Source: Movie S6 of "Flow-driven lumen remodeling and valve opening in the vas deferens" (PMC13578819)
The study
The authors expose the vas deferens of living, isoflurane-anaesthetised adult male mice, apply phenylephrine (PE, an adrenergic agonist used to trigger smooth muscle contraction) to its surface, and use live imaging to study how the duct wall, the sperm in the lumen and kinase signalling behave.

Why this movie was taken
It is one of a set filming luminal sperm in the proximal vas deferens before PE, about 2 min after and about 5 min after; this is the 2 min one (printed label "2 min after PE"). The mouse is a Pax2-LynVenus reporter, in which Venus labels the plasma membrane of sperm and of epithelial cells (shown in grey). Intravital two-photon microscopy, single panel. Orange arrows are velocity vectors computed by optical flow between consecutive frames; they are an analysis overlay, not a stain. For the in vivo work, 10 µl of 10 mM PE was used. The printed clock runs from 0 to 37 s over 66 frames, so about 0.6 s per frame; 0 s is the start of this clip, not the time of PE addition. Scale bar 50 µm. Which side of the frame is proximal or distal is not marked.

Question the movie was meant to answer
How do the sperm in the lumen move about 2 min after PE, in what directions, how well aligned, and does this change over the clip?

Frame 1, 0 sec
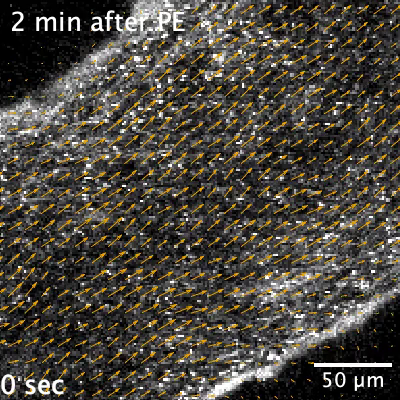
The proximal vas deferens is a muscular tube that stores sperm and drives them toward the urethra at ejaculation. LynVenus marks the plasma membranes of its epithelium, seen as a bright band on each side, and of the sperm packing the roughly 200 µm lumen between them as dense speckle. The thick smooth muscle coat outside is unlabelled and dark. Normally sympathetic nerves release noradrenaline and ATP onto this muscle. PE imitates the noradrenaline arm: α1-adrenoceptors acting through Gq raise calcium, and the muscle shortens. In isolated mouse vas deferens much of PE's effect is indirect, because it makes the nerve terminals leak noradrenaline (PMC9546997). Sperm stored upstream in the cauda epididymis are kept quiescent (PMC7432785), and those here probably are too, so the wall is expected to supply most of the transport force. The experiment asks how that force moves the sperm mass about 2 min after PE.

At the start of this clip the sperm are already moving as one body: almost all vectors across the lumen point the same way, roughly parallel to the duct. Vectors shrink toward the epithelium, as expected if the contents slide past the wall; the dark tissue outside gives the optical flow nothing to follow, so its empty vectors say little. Such alignment suggests pressure-driven bulk flow, probably from contraction outside the field, rather than individual swimming. Whether this flow runs distally cannot be told, and one frame cannot show whether it lasts.

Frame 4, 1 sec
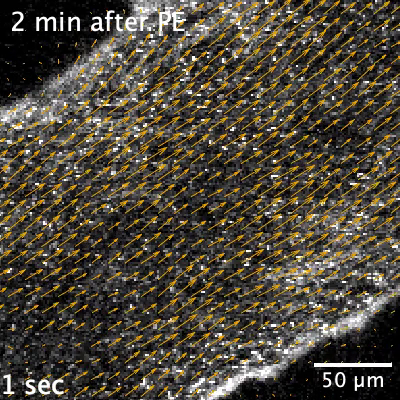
The sperm mass is speeding up while keeping its heading, from about 14 to 17 µm/s in the core over this interval. Vectors across most of the lumen lengthen step by step and stay closely parallel to the duct, and a bright streak of sperm beside one wall drifts the same way. The two epithelial bands hold their position to within a couple of micrometres and do not close in, so this segment is not squeezing its own contents. The extra push probably comes from a steeper pressure difference along the duct, set up by muscle contracting, or perhaps relaxing, outside the field. PE has been present for about 2 min, so a change this fast probably reflects phasic muscle activity rather than more drug arriving.

Vectors shorten at one edge of the mass, at the upstream end of the field, but the faint sperm there advance as fast as their neighbours and also gain speed. The short vectors mark poor tracking of a dim region, not slower sperm. Vectors now also reach onto one epithelial band. Because that band barely shifts, they probably reflect smoothing in the optical flow, though slight wall movement is possible.

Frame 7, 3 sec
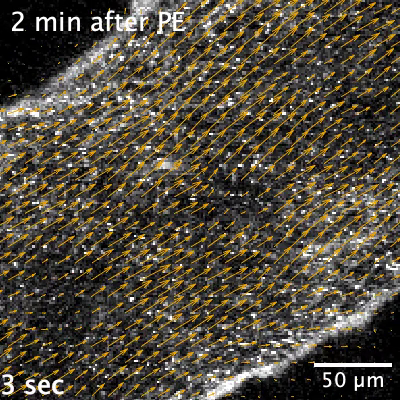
The flow has settled into a sustained run: the sperm mass holds its heading, and most vectors are as long as before, with a further gain mainly in the half of the lumen away from the bright streak. That streak moves about 25 to 30 µm in under 2 s, roughly 15 µm/s, and stays recognisable as a patch, while the core runs at about 18 µm/s. Sperm swimming independently would tend to break the streak up, so this favours passive carriage. A bright clump closer to the epithelium covers less than half that distance, so layers shear past one another as the wall drags on the dense contents. Both epithelial bands stay put, so the driving pressure still probably comes from muscle outside the field.

Short vectors now appear within dim patches, one near mid-lumen, but the sparse sperm in that patch keep pace with the surrounding stream. Optical flow is losing track where the sperm signal is weak; the contents are not stalling there.

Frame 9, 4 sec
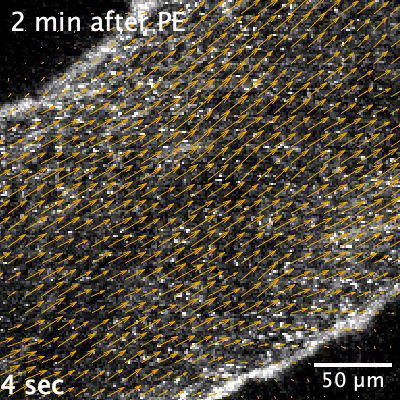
The sperm mass is still being carried at an almost steady speed, now more like a plug than before. A bright clump near mid-lumen and the streak beside the wall each travel about 20 µm in roughly 1.2 s, or 16 to 17 µm/s. They advance by similar amounts in successive frames, and vectors remain short close to the epithelium. This refines the earlier picture of sliding layers: much of the shear is probably confined near the wall, while the core moves together, as a densely packed sperm suspension might.

The mid-lumen clump fades and draws out along the flow, perhaps from residual shear or from partly leaving the imaged plane.

Vectors return across the mid-lumen dim patch and the upstream edge, so the short ones there were probably tracking failures rather than stalled sperm. Neither epithelial band visibly moves inward, so the duct here still acts as a conduit while muscle elsewhere probably sustains the pressure difference.

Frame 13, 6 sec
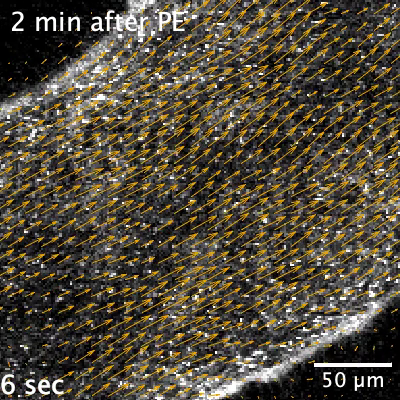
The pressure-driven run gains speed: sperm in the core go from about 18 to 20 µm/s over this interval with no change of heading. The mid-lumen sperm clump moves about 35 to 40 µm in roughly 2.3 s, slightly slower than the core as a whole. As it travels it becomes fainter and more ragged. Its sperm are probably spreading apart through residual shear or leaving the optical plane, so the core is not a rigid plug. A bright patch of sperm near one epithelial band advances more slowly late in the interval, which again fits drag from the wall.

Vectors collapse again at the upstream edge where the sperm signal has dimmed, yet the few sperm visible there still move with the stream, so this is poor tracking rather than stalling.

Both bands drift outward by one to three micrometres, so the duct widens slightly while the flow quickens. That could be slow relaxation of the local muscle or distension by the passing contents. Either way the driving squeeze is not here, and muscle outside the field probably supplies it.

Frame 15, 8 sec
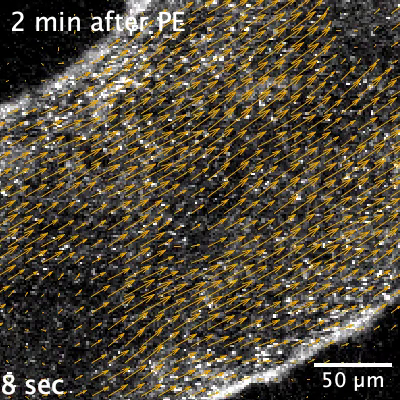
The sperm mass keeps its heading and probably gains a little speed. Core vectors lengthen modestly, and over roughly 1.1 s the ragged mid-lumen clump advances about 25 µm. Its blurred outline makes that distance approximate. Bright sperm nearer one epithelial band move only about 15 µm, so the core still outruns sperm near the wall. Both bands hold their position and spacing, so a small rise in the pressure difference set by muscle outside the field remains the likeliest cause.

The contents themselves look patchy. The dim zone at the upstream edge has grown, and vectors also collapse in a dim patch at the downstream edge and shorten in a small mid-lumen one. A real stall should deflect the surrounding stream, yet neighbouring vectors stay long and parallel, so poor tracking is still more likely. The dim zones could be sperm-poor luminal fluid between denser batches, or sperm lying outside the optical plane.

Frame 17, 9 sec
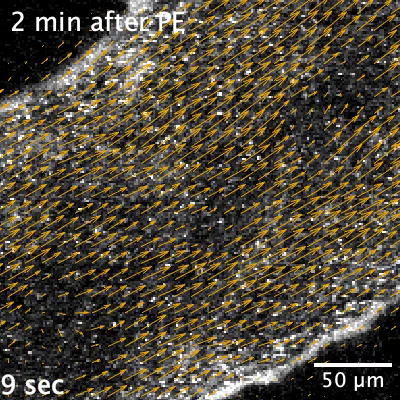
The run continues at much the same speed and heading. The bright streak of sperm beside one epithelial band travels about 20 µm in roughly 1.2 s, in two similar steps, and stays recognisable, so these sperm are still being carried rather than swimming independently.

The patchiness now says more about the contents. Vectors have recovered at the downstream edge, while short ones appear in a dim region just behind it, and the short mid-lumen ones have shifted downstream. Stalled regions anchored to the wall should stay put, so sperm-poor fluid travelling with the stream, poorly tracked, is a better fit. At the upstream edge, vectors partly return, and the remaining tiny ones point in scattered directions, as noise would.

Longer vectors now reach onto the band next to the streak. Its outer edge barely moves, so smoothing from the passing sperm is likelier, though the flow may drag the lining slightly. The lumen does not visibly narrow, so the driving contraction is still probably outside the field.

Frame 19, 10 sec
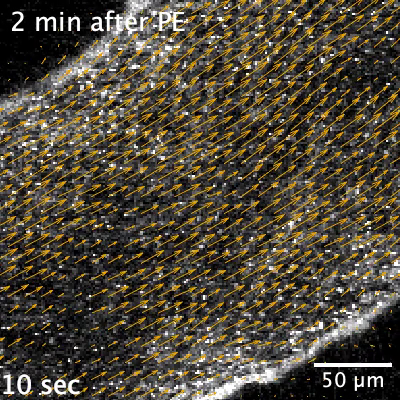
The sperm mass begins to ease: core speed slips from about 22 to 19 µm/s over this interval, while the measured motion stays closely aligned. A brighter patch of sperm between mid-lumen and one wall advances roughly 25 µm in about 1.2 s, in line with the core. The bright streak beside the opposite epithelium moves on, then breaks into scattered points. Shear near the wall is probably spreading these sperm, though some may have left the optical plane. The pressure difference along the duct has probably just passed a maximum.

At the upstream edge the scattered vectors give way to short ones that share the common heading, so that zone was not a lasting stall. The short vectors near the downstream edge again shift along the stream, supporting sperm-poor contents being carried with it.

Vectors just outside the band beside the streak shrink as the streak disperses, favouring smoothing over lining drag. Neither band moves inward, so this segment still acts as a conduit, probably driven from elsewhere.

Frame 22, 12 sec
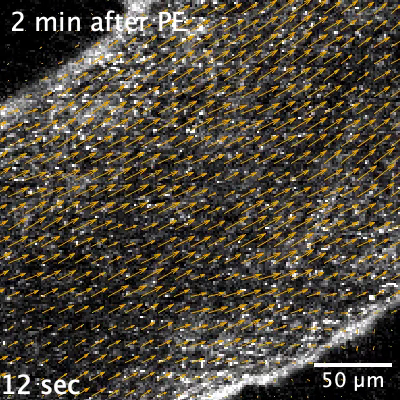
The sperm mass is losing drive while still carried as one aligned body: core speed falls steadily from about 19 to 16 µm/s, in the upstream and downstream halves alike. Vectors across much of the lumen shorten to match, although their lengths flicker. Because the whole stream slows together, the pressure difference along the duct is probably easing as muscle outside the field relaxes or its contraction wave passes, though rising resistance downstream would look the same.

Near the downstream edge, the cluster of short vectors is gone while the surrounding stream continues, as expected if sperm-poor contents were swept out.

The epithelial bands keep edging apart, by a micrometre or two in this interval. One of them shifts outward more than the other, and this may explain why some core vectors tilt slightly toward that side. The segment is slowly widening, not squeezing, so its muscle is probably relaxing or being gently stretched by its contents.

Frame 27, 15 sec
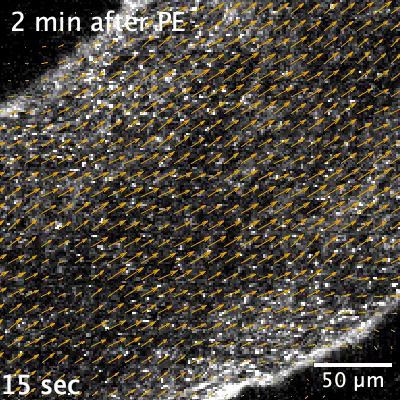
The sperm mass keeps slowing, from about 16 to 12 µm/s, and is now running at little more than half of its fastest pace. It remains one aligned stream with an unchanged heading, and the fall is gradual and shared by both halves of the lumen. A diffuse bright patch of sperm between mid-lumen and one wall advances only about 30 µm in nearly 3 s, roughly 10 µm/s, as expected for sperm nearer the wall in this slower stream. The pressure difference along the duct is therefore probably draining away as the muscle that drove the run relaxes, although rising resistance downstream would have the same effect. Nothing suggests a sudden loss of drive.

The stream is also more even: vectors at the upstream edge are now mostly regular, as expected if the dim, poorly tracked batches have passed.

The epithelial bands continue to creep apart, mainly on one side, by about 2 to 3 µm. The duct here has become roughly 5% wider than at the start. Slow relaxation of local circular muscle would do this, as would filling, and there is no sign of local squeezing.

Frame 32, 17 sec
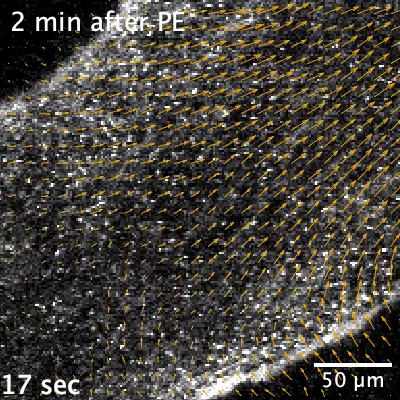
The wall in this segment now seems to start squeezing its own contents. For most of the interval the sperm mass holds its aligned run with little change. Then, within about one frame (0.6 s), vectors on the epithelial band beside the downstream half of the lumen turn inward, almost perpendicular to the wall, and the band itself shifts inward by a few micrometres. Near the opposite band, vectors tilt away from the wall, though that band barely moves.

Sperm in the upstream half nearly stall on the moving wall's side, while downstream sperm stay fast and bend away from it. A local squeeze would do this, adding forward flow downstream and opposing the incoming stream upstream. Vectors collapse here over a much wider region than the earlier dim patches, so poor tracking alone is unlikely. Local circular muscle contraction is the probable cause, so the duct is no longer just a conduit. With only one abrupt step, bending or displacement of the duct by muscle elsewhere remains possible.

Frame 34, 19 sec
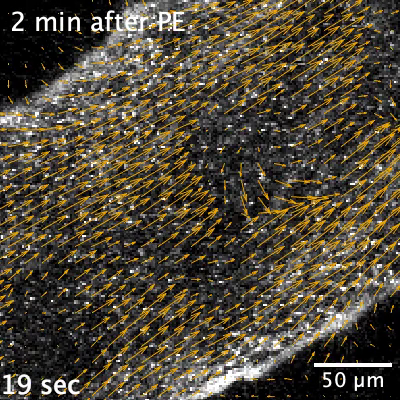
The duct wall now squeezes from both sides, and the sperm mass then surges forward. In the first 0.6 s the opposite epithelial band also turns inward, and sperm that had stalled beside the first band start moving along the duct again. By the end the two bands have each closed in by roughly 5 µm within this interval, and the duct has lost about 10 µm of width. Closing from both sides favours circular muscle contraction over bending or displacement of the whole duct.

In the next step the sperm jump from about 10 to 26 µm/s across most of the lumen and realign with the duct, even near the bands. The surge includes sperm entering from upstream, which a squeeze confined to this segment would hold back. Muscle further upstream is therefore probably contracting too, perhaps as a travelling wave, though relaxation downstream could contribute.

A dim mid-lumen patch shows collapsed or sideways vectors, but the sparse sperm within it are carried straight along the duct at the same speed as the rest. The sideways vectors are failed tracking of fast, sparse sperm, not an eddy.

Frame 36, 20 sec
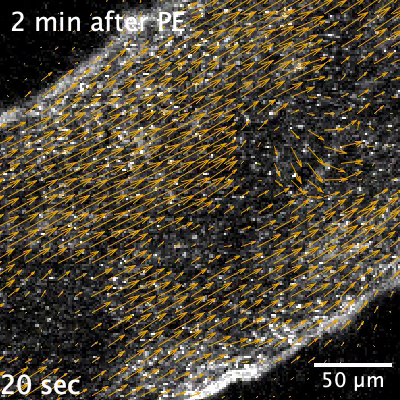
The squeeze by this segment's wall is all but complete, and the sperm mass reaches its fastest pace, about 30 µm/s, before just beginning to ease. Both epithelial bands gain only another micrometre or so of narrowing and then stay put, and the vectors beside them swing from pointing inward to lying along the duct. A bright patch of sperm in the upstream half travels about 30 µm in 1.2 s, against roughly 12 µm/s in the core just before the squeeze. Local narrowing is therefore no longer the main driver. Muscle upstream is probably pushing sperm through, while local muscle may hold its shortened length. Vectors shorten modestly beside the band on the downstream side, in step with the first easing of the core.

The dim patch with sideways vectors moves downstream by several tens of micrometres with the stream, and its sparse sperm head the same way as their neighbours. It is a passing sperm-poor batch being mistracked, rather than sperm turning or stalling at a fixed site.

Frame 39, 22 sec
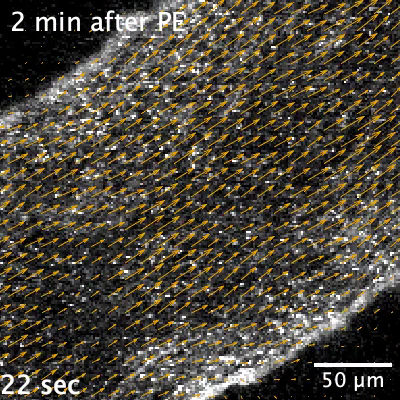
The surge collapses almost as fast as it rose: core speed halves, from about 27 to 14 µm/s, within two to three frames, then steadies and begins to recover. The sperm mass keeps its heading and does not reverse. Both epithelial bands stay close to their narrowed positions, reopening by no more than about a micrometre, so local muscle has not clearly relaxed and refilling of a widening segment is unlikely to explain the slowing. The upstream contraction is probably weakening or its wave has passed, though rising resistance downstream could do the same. A baseline pressure difference evidently remains.

The sideways vectors in the mid-lumen vanish within one frame (0.6 s), sooner than the stream could sweep that region out of view, and parallel ones replace them as the flow slows. This again marks them as poor tracking of sparse, fast-moving sperm. Vectors also lengthen in the dim zone at the upstream edge, so sperm there had not stalled.

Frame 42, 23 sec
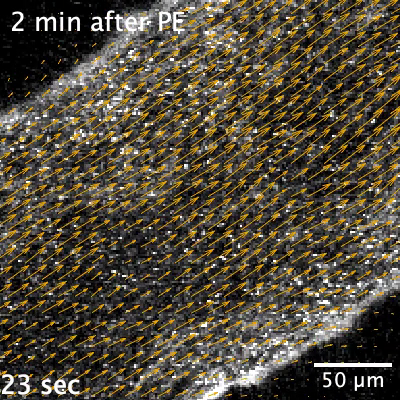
The sperm mass partly recovers its pace, so the drive had not run out when the surge collapsed. Core speed climbs from about 15 to 18 µm/s, well short of the surge, and the gain is proportionally larger in the half of the lumen beside the first band to squeeze. All vectors keep the heading along the duct. A sperm clump in the core advances about 20 µm in 1.1 s, which agrees. This looks more like rebound from a brief trough than a second surge.

The first band to squeeze eases outward by about 2 to 3 µm while the opposite band holds its narrowed position. A new local squeeze is therefore not driving the gain. Muscle upstream is probably still contracting, or resistance downstream has fallen, perhaps helped by this slight reopening.

Sperm close to either band remain slower than the core, consistent with wall drag. Vectors also lengthen in the dim zone at the upstream edge, so its contents are moving with the stream.

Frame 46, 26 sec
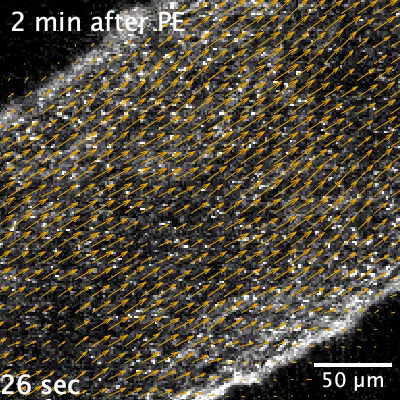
The rebound has levelled off into a sustained run: the sperm mass holds about 17 µm/s and its heading, with vectors still long and closely aligned across most of the lumen. Sperm close to the walls stay slower. Muscle upstream is therefore probably still holding up the pressure difference, although lower resistance downstream could do the same.

The wall opposite the first band to squeeze now eases outward by about 3 µm, while the first band barely moves. With this step the duct has regained roughly the width it had at the start of the clip. A slow return after a rapid squeeze is what relaxing circular muscle would give, although distension by the contents or tissue drift may add to it, and no new local squeeze appears.

A dim, sperm-poor mid-lumen patch with shorter vectors shifts downstream, consistent with carriage by the stream. Vectors also shorten in dim zones at the upstream and downstream edges, where this is poor tracking, because the sperm there keep the speed of the stream.

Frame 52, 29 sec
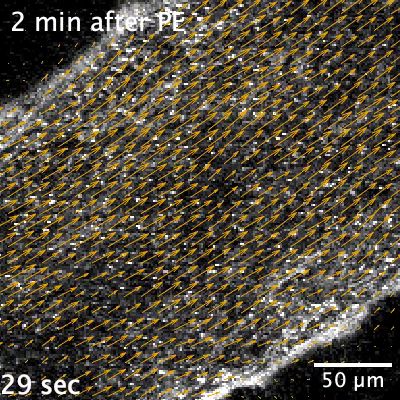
The sperm mass keeps running at a nearly steady pace, drifting up from about 17 to 18 µm/s, so the rebound has become a plateau rather than a brief pulse. Vectors stay long and closely aligned across the lumen, with no common slowing, which means the pressure difference along the duct is still being maintained, probably by muscle upstream.

The sperm-poor mid-lumen patch travels downstream by about 45 µm in roughly 3 s, and the cluster of short vectors travels with it. A second dim zone near the upstream edge also moves in along the stream. Both are therefore batches of dilute contents being carried and poorly tracked, not stalled sperm.

Both epithelial bands ease outward a little, by about 1 to 2 µm each, and slightly more on the side that squeezed first. That supports slow relaxation of the local muscle, though distension by the contents or drift of the tissue could look the same. Flow persists without further local squeezing, so this segment is again acting mainly as a conduit.

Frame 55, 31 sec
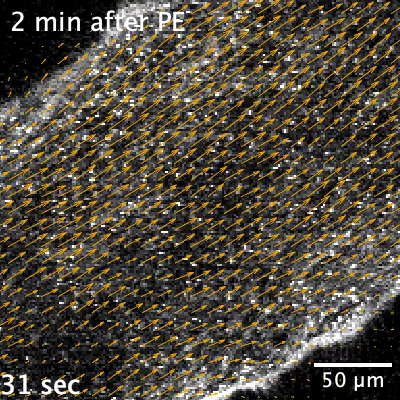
The plateau begins to give way: the sperm mass keeps its heading and stays closely aligned, but core speed slips from about 18 to 16 µm/s over this interval. That step is small, so by itself it could be a fluctuation, and much of the pressure difference along the duct is still being maintained, probably by muscle upstream.

The second dim zone, which had been entering from the upstream edge, moves on by roughly 30 µm in just under 2 s, and its cluster of short vectors moves with it. Another dim region follows near the upstream edge, also with short vectors. Successive sperm-poor batches carried in the stream and poorly tracked remain a better explanation than stalled sperm, although some sperm may lie outside the optical plane.

The first band to squeeze moves outward by a further 2 to 3 µm, while the opposite band hardly changes. The duct is thus widening again as the flow eases, as slow relaxation of its circular muscle would produce, although filling or drift is possible. No local squeezing is seen.

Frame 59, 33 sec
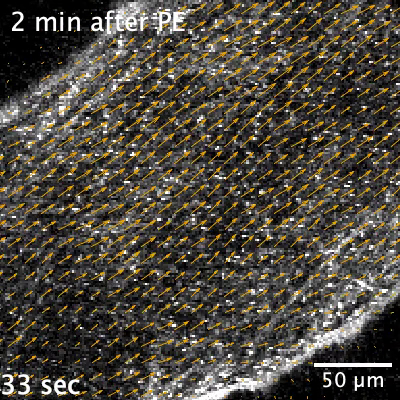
The sustained run is now fading: the sperm mass slows across the whole lumen but keeps its heading. Core speed falls over successive steps from about 16 to 11 µm/s, nearly a third. A ragged sperm clump in the upstream half of the core advances about 25 to 30 µm in 2.3 s, which agrees within its blurred outline.

Because well-labelled and dim regions slow together and stay aligned, a falling pressure difference explains this better than poor tracking. Muscle upstream is probably relaxing or its contraction is moving on, although rising resistance downstream would look the same. With no reversal, some forward pressure remains, and the slowing could yet prove to be another trough.

Both epithelial bands hold their positions to within about a micrometre, so the reopening of the duct has levelled off. No vectors turn inward from the walls as they did in the squeeze, so neither a new local contraction nor further widening accounts for the slowing.

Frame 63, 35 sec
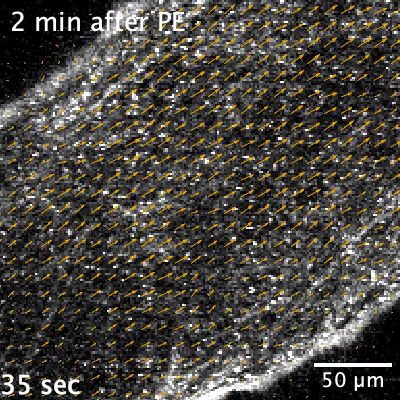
The stream keeps dying away, and the sperm mass is now slower than in the trough that followed the surge. Core speed falls by roughly another quarter, from about 11 to 8 µm/s, in gradual steps and without a rebound, and the slowing reaches both halves of the lumen. The stream stays aligned and does not reverse, so some forward pressure difference remains.

PE has not visibly been removed, so fading drive probably reflects phasic muscle activity. In isolated mouse vas deferens, PE gives a fast contraction followed by a maintained one (PMC9546997), so a waxing and waning drive is not simply the drug's tonic effect. The same study's movie at 5 min after PE shows repeated wall squeezes about 19 s apart, which fits a phasic muscle. Muscle upstream may be relaxing as its calcium falls, a process usually slower than the onset of force, though rising resistance downstream would look the same.

Both epithelial bands stay within a micrometre or so of their positions and no vectors turn inward, so neither a local squeeze nor clear widening explains the slowing. Vectors are smallest in the dim zone at the upstream edge, where poor tracking probably exaggerates it.

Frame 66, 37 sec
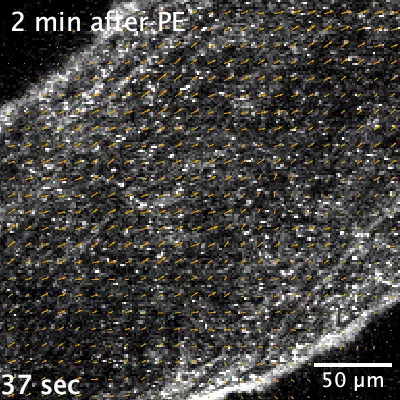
The run fades to a slow creep: the sperm mass loses about half of its remaining speed, from about 8 to 4 µm/s, without reversing. Vectors ease at first, then shorten sharply in the last 0.6 s across both halves of the lumen. A core clump and a brighter patch nearer one wall advance only about 5 to 10 µm in 1.7 s, so the sperm themselves are slowing, not just the tracking.

Both epithelial bands hold their positions to within about a micrometre, so neither local squeezing nor clear widening explains this. The pressure difference is probably collapsing as muscle upstream relaxes, although downstream resistance could be rising. Alignment loosens slightly, with many vectors tilting off the duct axis and a few turning sideways in the downstream core. Tracking noise shows more at low speed, but weak wall or tissue movement could contribute.

Over this clip, the flow keeps one direction while its speed fluctuates strongly, and the wall widens slowly, squeezes once and slowly reopens, as phasic muscle activity would produce. Whether another squeeze follows cannot be told.

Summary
The proximal vas deferens stores dense, probably quiescent sperm, and its muscular wall is expected to supply most of the transport force. PE shortens that muscle through α1-adrenoceptors, Gq and calcium, in isolated mouse vas largely by releasing noradrenaline from the nerves (PMC9546997). Pressure differences along the duct then carry sperm past the lining.

The sperm mass was already flowing as one body at 0 s, at about 14 µm/s. It sped up to about 22 µm/s at 9 s, then slowed to about 12 µm/s by 15 s, while the duct marked by the LynVenus epithelium widened slowly by about 12 µm (5%). This segment was therefore acting as a conduit, probably driven by muscle outside the field. At about 17 s one band moved inward and upstream sperm almost stalled; the opposite band followed, and by 19 s the duct had narrowed by about 16 µm. Sperm surged to about 30 µm/s at 19 s, fell to about 14 µm/s at 21 s, and recovered to a plateau of 17 to 18 µm/s until about 30 s. The duct reopened gradually over the same period. Flow then faded to about 4 µm/s by 37 s without reversing, probably as upstream muscle relaxed.

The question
About 2 min after PE, sperm move together in one direction, roughly parallel to the duct, and the heading never reverses. Alignment is high for most of the clip. It loosens truly during the wall squeeze (17 s) and slightly in the final creep (37 s); the sideways or collapsed vectors in dim patches (19 to 20 s) are mistracked, because the sperm there move with the stream. Speed changes strongly: a rise and fall, a squeeze with a brief surge, a rebound plateau, then fading. The before-PE movie differs clearly: vectors point in many directions and the core creeps at only about 1 µm/s. Long arrows there despite little motion mean arrow lengths should not be compared between movies. That contrast supports PE as the cause, without a vehicle control in this set. Direction is answered only partly, because proximal and distal are unmarked, and where the driving muscle lies cannot be shown.

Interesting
1. The wall widened slowly, closed by about 7% in roughly 2 s, then reopened over about 12 s, with one side starting about one frame before the other (17 s). Circular muscle may contract phasically and be recruited unevenly, perhaps within a travelling wave. I am confident of the narrowing, moderately sure of the order, since tissue shift could contribute. Test: image muscle calcium and wall position together at several sites along the duct.

2. The core moved almost as a plug, with shear concentrated near the epithelium: within about 20 µm of a band, sperm moved at roughly half to three quarters of core speed. Packed sperm may behave as a shear-thinning or yield-stress suspension. Moderately sure, because a curved, out-of-plane wall would also shape the profile. Test: track sparsely labelled sperm or beads across the lumen and measure the rheology of the luminal contents.

3. The stream faded here without visible backflow (33 to 37 s), yet in the 5 min movie each fading run stops, reverses, and is followed by a squeeze that sends sperm the original way again, with squeezes about 19 s apart. Net transport may come from repeated to-and-fro strokes that are unequal. Low confidence, because this clip holds one squeeze and ends before flow stops. Test: record continuously from 2 to 5 min, with diameter measured upstream and downstream.

